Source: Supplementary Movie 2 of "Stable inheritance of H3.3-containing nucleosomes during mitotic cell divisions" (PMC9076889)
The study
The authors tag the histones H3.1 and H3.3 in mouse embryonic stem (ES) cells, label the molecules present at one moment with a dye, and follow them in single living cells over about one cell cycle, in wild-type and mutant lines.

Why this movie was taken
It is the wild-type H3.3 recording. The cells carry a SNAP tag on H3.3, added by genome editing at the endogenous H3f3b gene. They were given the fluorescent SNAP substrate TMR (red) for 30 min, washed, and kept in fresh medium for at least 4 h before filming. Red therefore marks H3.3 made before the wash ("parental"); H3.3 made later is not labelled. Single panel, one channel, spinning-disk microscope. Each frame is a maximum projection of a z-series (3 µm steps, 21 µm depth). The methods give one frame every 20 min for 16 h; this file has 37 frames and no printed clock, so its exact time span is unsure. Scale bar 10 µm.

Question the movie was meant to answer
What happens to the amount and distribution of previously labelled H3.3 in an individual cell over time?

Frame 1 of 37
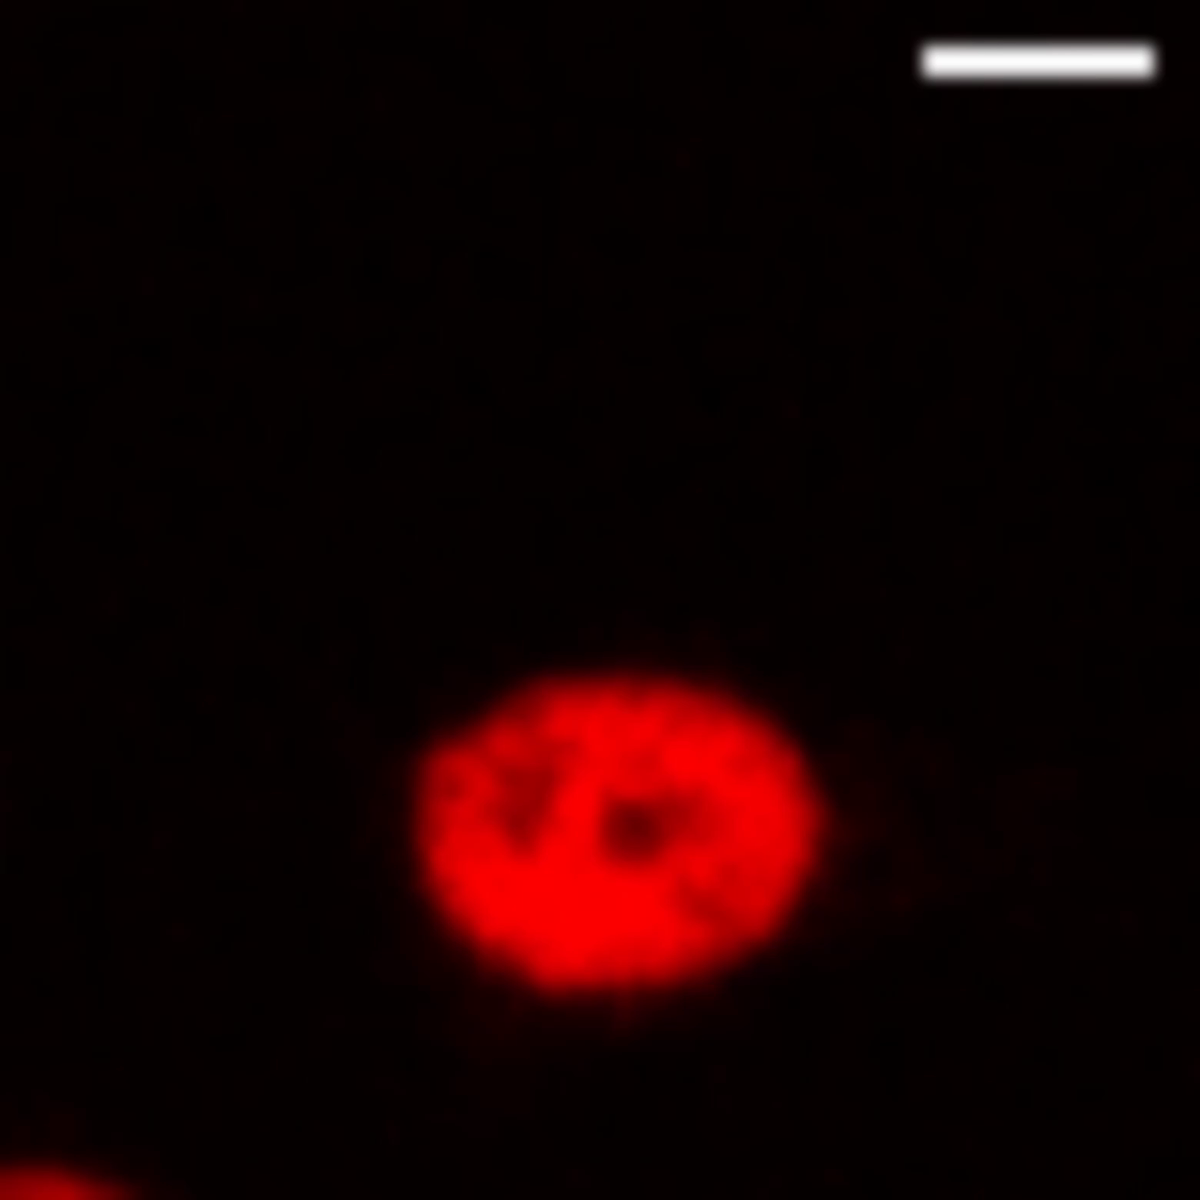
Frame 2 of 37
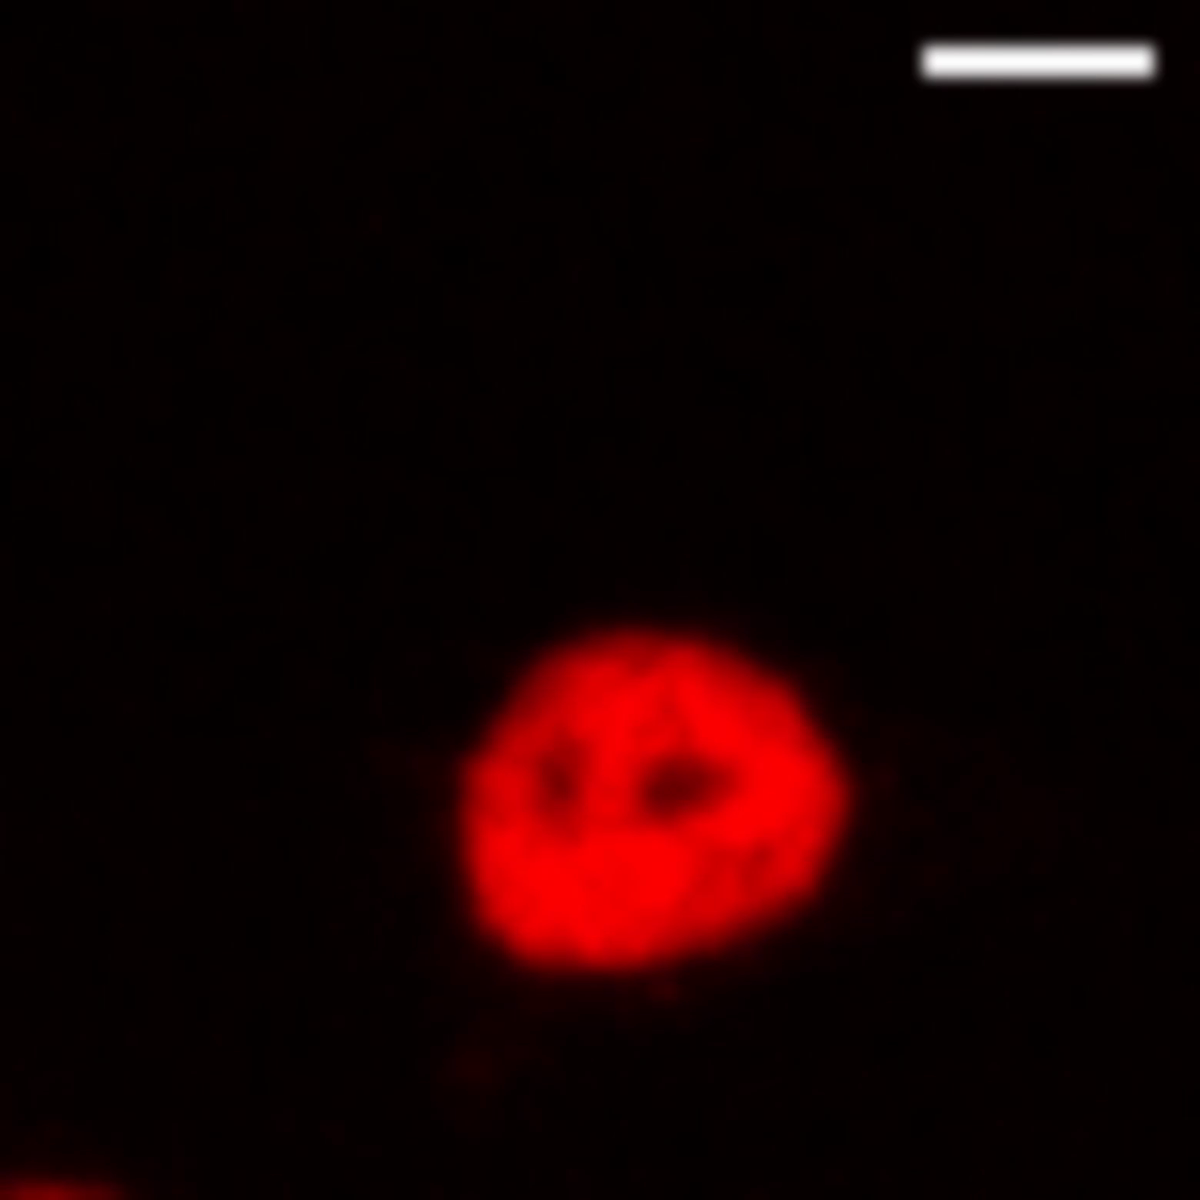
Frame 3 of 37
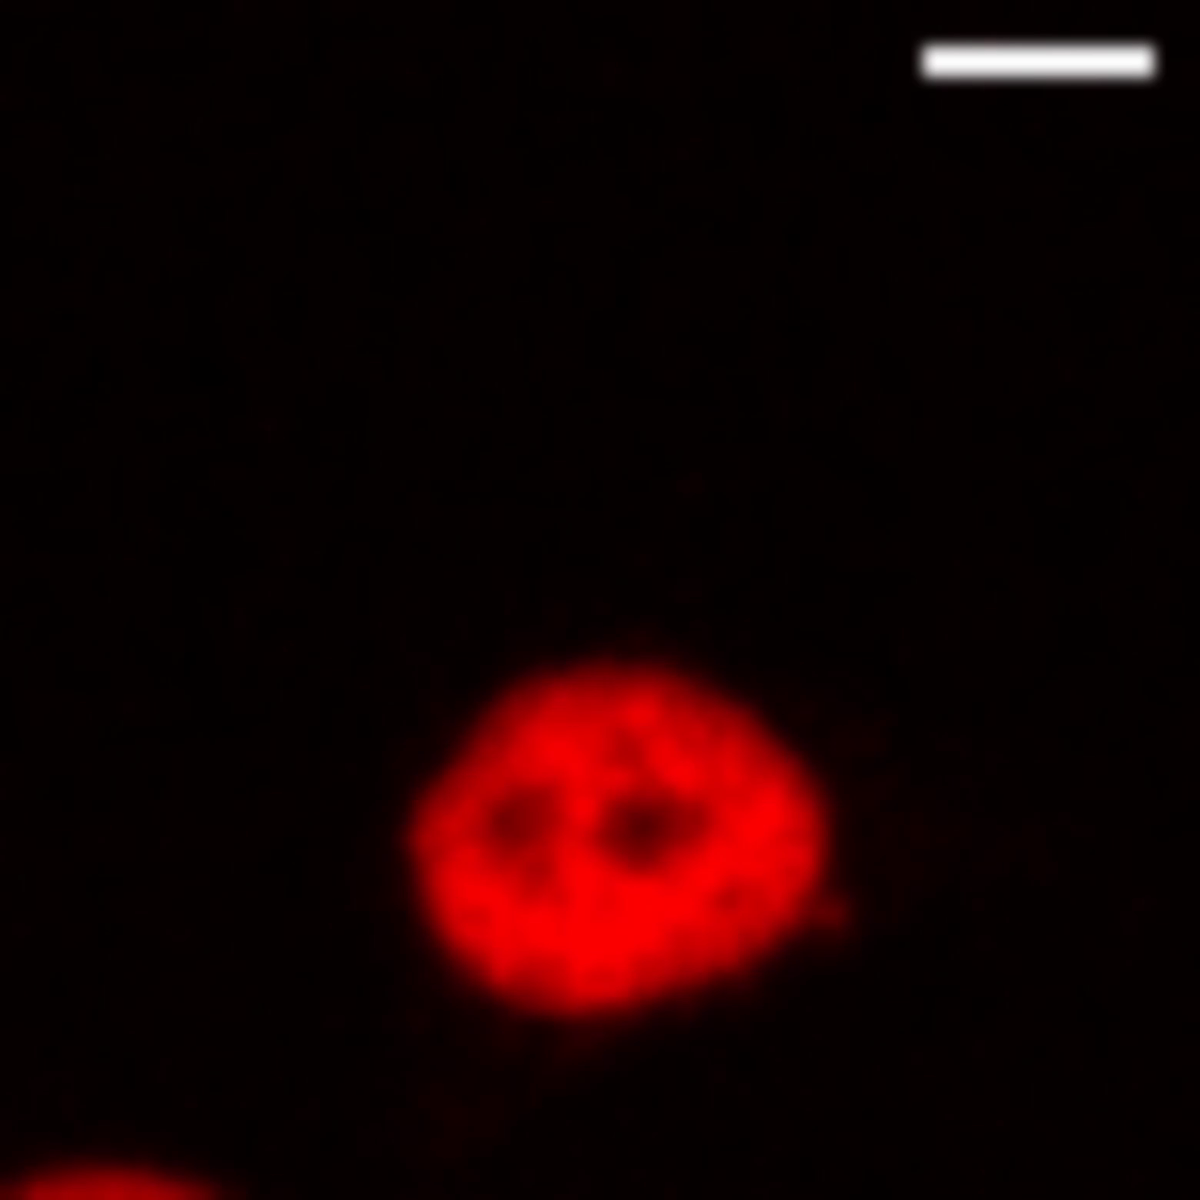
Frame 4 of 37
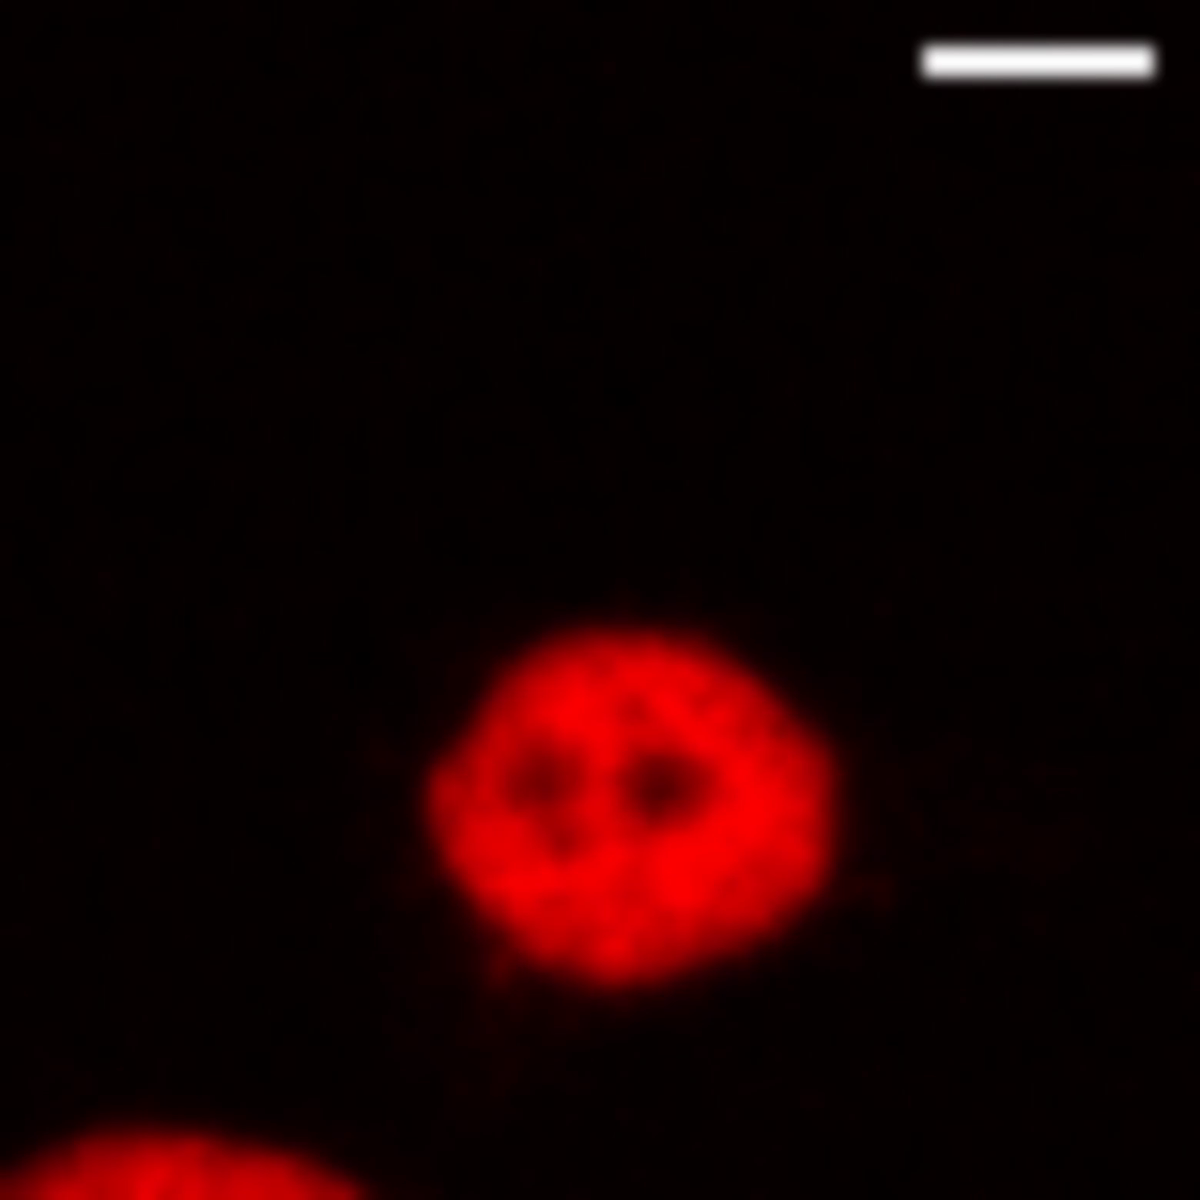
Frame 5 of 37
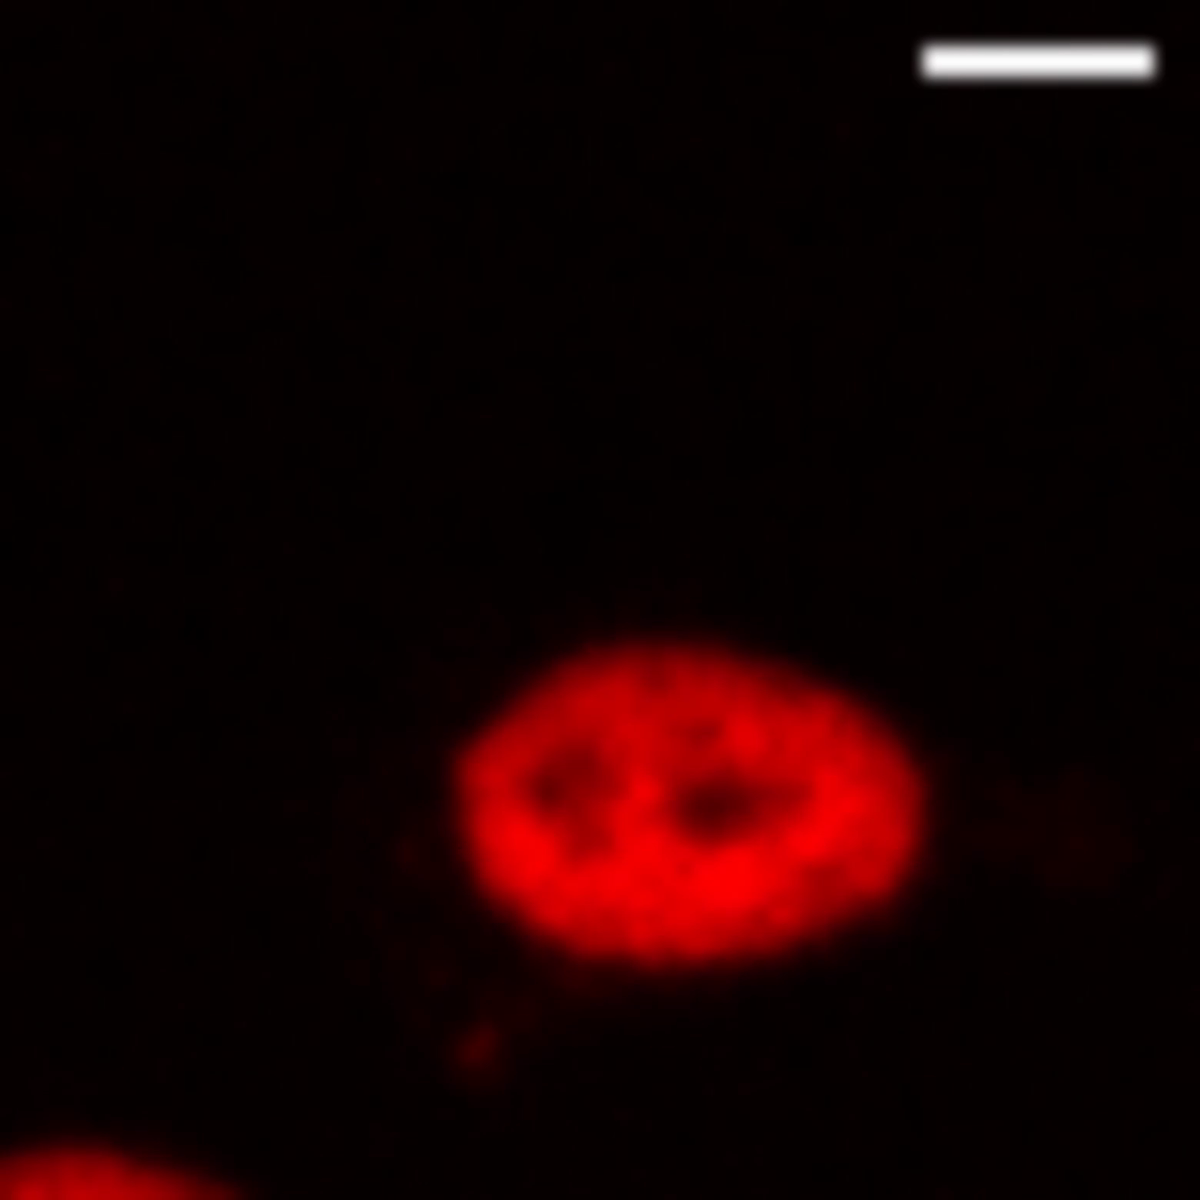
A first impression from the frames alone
Brightness mirrors area even in brief shape changes, which a pure concentration readout would not do. TMR-H3.3 dims as the outline widens and recovers as it contracts within one frame, by amounts close to the area change. If a maximum projection reported only local H3.3 concentration, flattening at constant volume should not dim it. So either nuclear volume changes reversibly by several percent within a nominal 20 min, or the optics integrate over depth and the projection behaves partly like a sum. The long trend bears on this: isotropic volume doubling would raise area by about 1.59 and halve concentration, whereas the mean falls only to about 0.65, close to 1/area. That fits depth integration or growth at nearly constant height. The choice decides how far the retention estimate can be trusted.

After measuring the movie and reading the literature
Wider nuclei look dimmer, probably from depth blur
In all six filmed nuclei, the glow of old histones dims when the nucleus spreads and brightens when it shrinks, probably because the microscope collects light through much of the nuclear depth, although real quick volume changes have not been ruled out.

The deciding test, the raw z-stacks, is not available, so what follows establishes the effect but only infers its cause.

The first reader noticed that old H3.3 dims when the nucleus widens and brightens when it contracts. All four named steps show it: area changes of +2.9, -3.3, +6.1 and -5.4% come with core brightness changes of -3.9, +5.1, -6.4 and +6.2%. Over frames 1-31 the one-frame changes correlate at -0.95 with slope -1.00, while total signal varies about 1% per step and ends where it began, although area grows 1.7-fold. Early saturation does not explain it.

It appears in 6 of 6 wild-type nuclei, one per movie, with H3.1 and H3.3 and two dyes. In the single nucleus with a second colour, soluble geminin dims with the same widenings (r about -0.8 to -0.9). There, at least, histone loss or rebinding is not needed.

A sharp maximum projection should barely dim when a nucleus flattens at constant volume; simulation gives slopes of 0 to -0.25 for a 1 um section and about -0.8 to -1 when axial blur approaches nuclear height. Volume change at fixed height also gives -1. Depth integration is favoured by the domed profile of geminin in one round mitotic cell, a noisy test, and by two nuclei in which total signal rises with area (Movie 10, slope 0.31; Movie 16, up to 0.27). Against it, four nuclei show no such rise, which a full sum or constant-height volume change fits better. Geminin and H3.3 slopes also differ within one cell. I give depth integration 60%, real volume change 18%. The long trend alone cannot separate them.

The consequence is modest. The paper integrates signal on maximum projections, and near-complete compensation makes that workable. It is not always shape-proof: in Movie 10, two single-frame contractions (f25, f28) lower the total by about 7%, similar to the mutant-wild-type gap of roughly 3-7% read by eye from Figs 3 and 4. Movie 10's total also drifts down 16% by frame 33, from bleaching, loss or shape; I cannot tell which. Random shape noise averages out over 60-80 cells. Only a systematic shape difference between genotypes would bias the result, and I opened no mutant movie. The paper does not discuss this in the passages searched; Fig. 2 and supplementary figure pages were not viewed. Integrated nuclear fluorescence without 3D stacks is standard, so this is an ordinary imaging effect, not new biology.

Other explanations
1. Reversible volume change at constant height with true concentration readout. For: simulated core slope -1 and integral slope 0, matching 4 of 6 nuclei; geminin co-varies. Against: it needs about 6% reversible volume change per frame here and 14-16% in Movie 1 (f26-28), and fails for Movies 10 and 16. No volume measured. 0.18.
2. The files are really sum projections. For: integral conserved in 4 of 6; domed geminin. Against: Methods say maximum; Movies 10 and 16 keep an area-dependent integral. Prophase is mixed: the integral falls about 8% in main f33 and 6.5% in Movie 10 f33, but not in Movies 1 or 7. 0.12.
3. Focus or illumination. For: edge width correlates +0.49 with area in main. Against: edge sign varies between movies, area and brightness oppose, and the two colours do not share integral changes (r -0.16 to -0.29, not significant). 0.07.
4. Segmentation coupling or saturation: survives core median, 90th percentile and unsaturated frames. 0.03.

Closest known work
PMC6123973 (passages opened) is nearest: integrated nuclear fluorescence measures DNA content without 3D acquisition, with a 20x 0.8 NA lens. Same principle; it does not test reversible shape changes in claimed maximum projections. PMC9076889 (source, passages opened): conserved integral at three stages, no shape test. PMC4726213 (passages opened): nuclei flatten as they widen, first without volume change, further flattening resisted; no brightness test. PMC10338514 (passages opened): local nuclear contour fluctuations with chromatin intensity rising at invaginations; not whole-nucleus. PMC6085313 (search opening only): H3.3/H3.1 recycling, different readout. Left as new: only a technical measurement, in six published nuclei, that integral-area coupling ranges from none to 0.31.

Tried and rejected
Fixed-threshold segmentation, replaced by half-plateau contour. Edge width and texture as defocus measures: no consistent sign. Metaphase as a sum-versus-maximum test: 46% of core pixels saturated at f34. Daughter sums (19.6-20.3M against 21.0M at f32): not decisive, summed area is also similar. Interpolation period 6.16 px: does not identify the objective; if it reflects a high-magnification lens, it would count against broad axial blur. Simulation slopes for 5 um nuclei are noisy and overshoot -1. Neighbour as illumination control: cut by the frame edge. Movie 3 includes frames where the mask touches the border (excluded by using frames 5-29, of which 3 still touch).

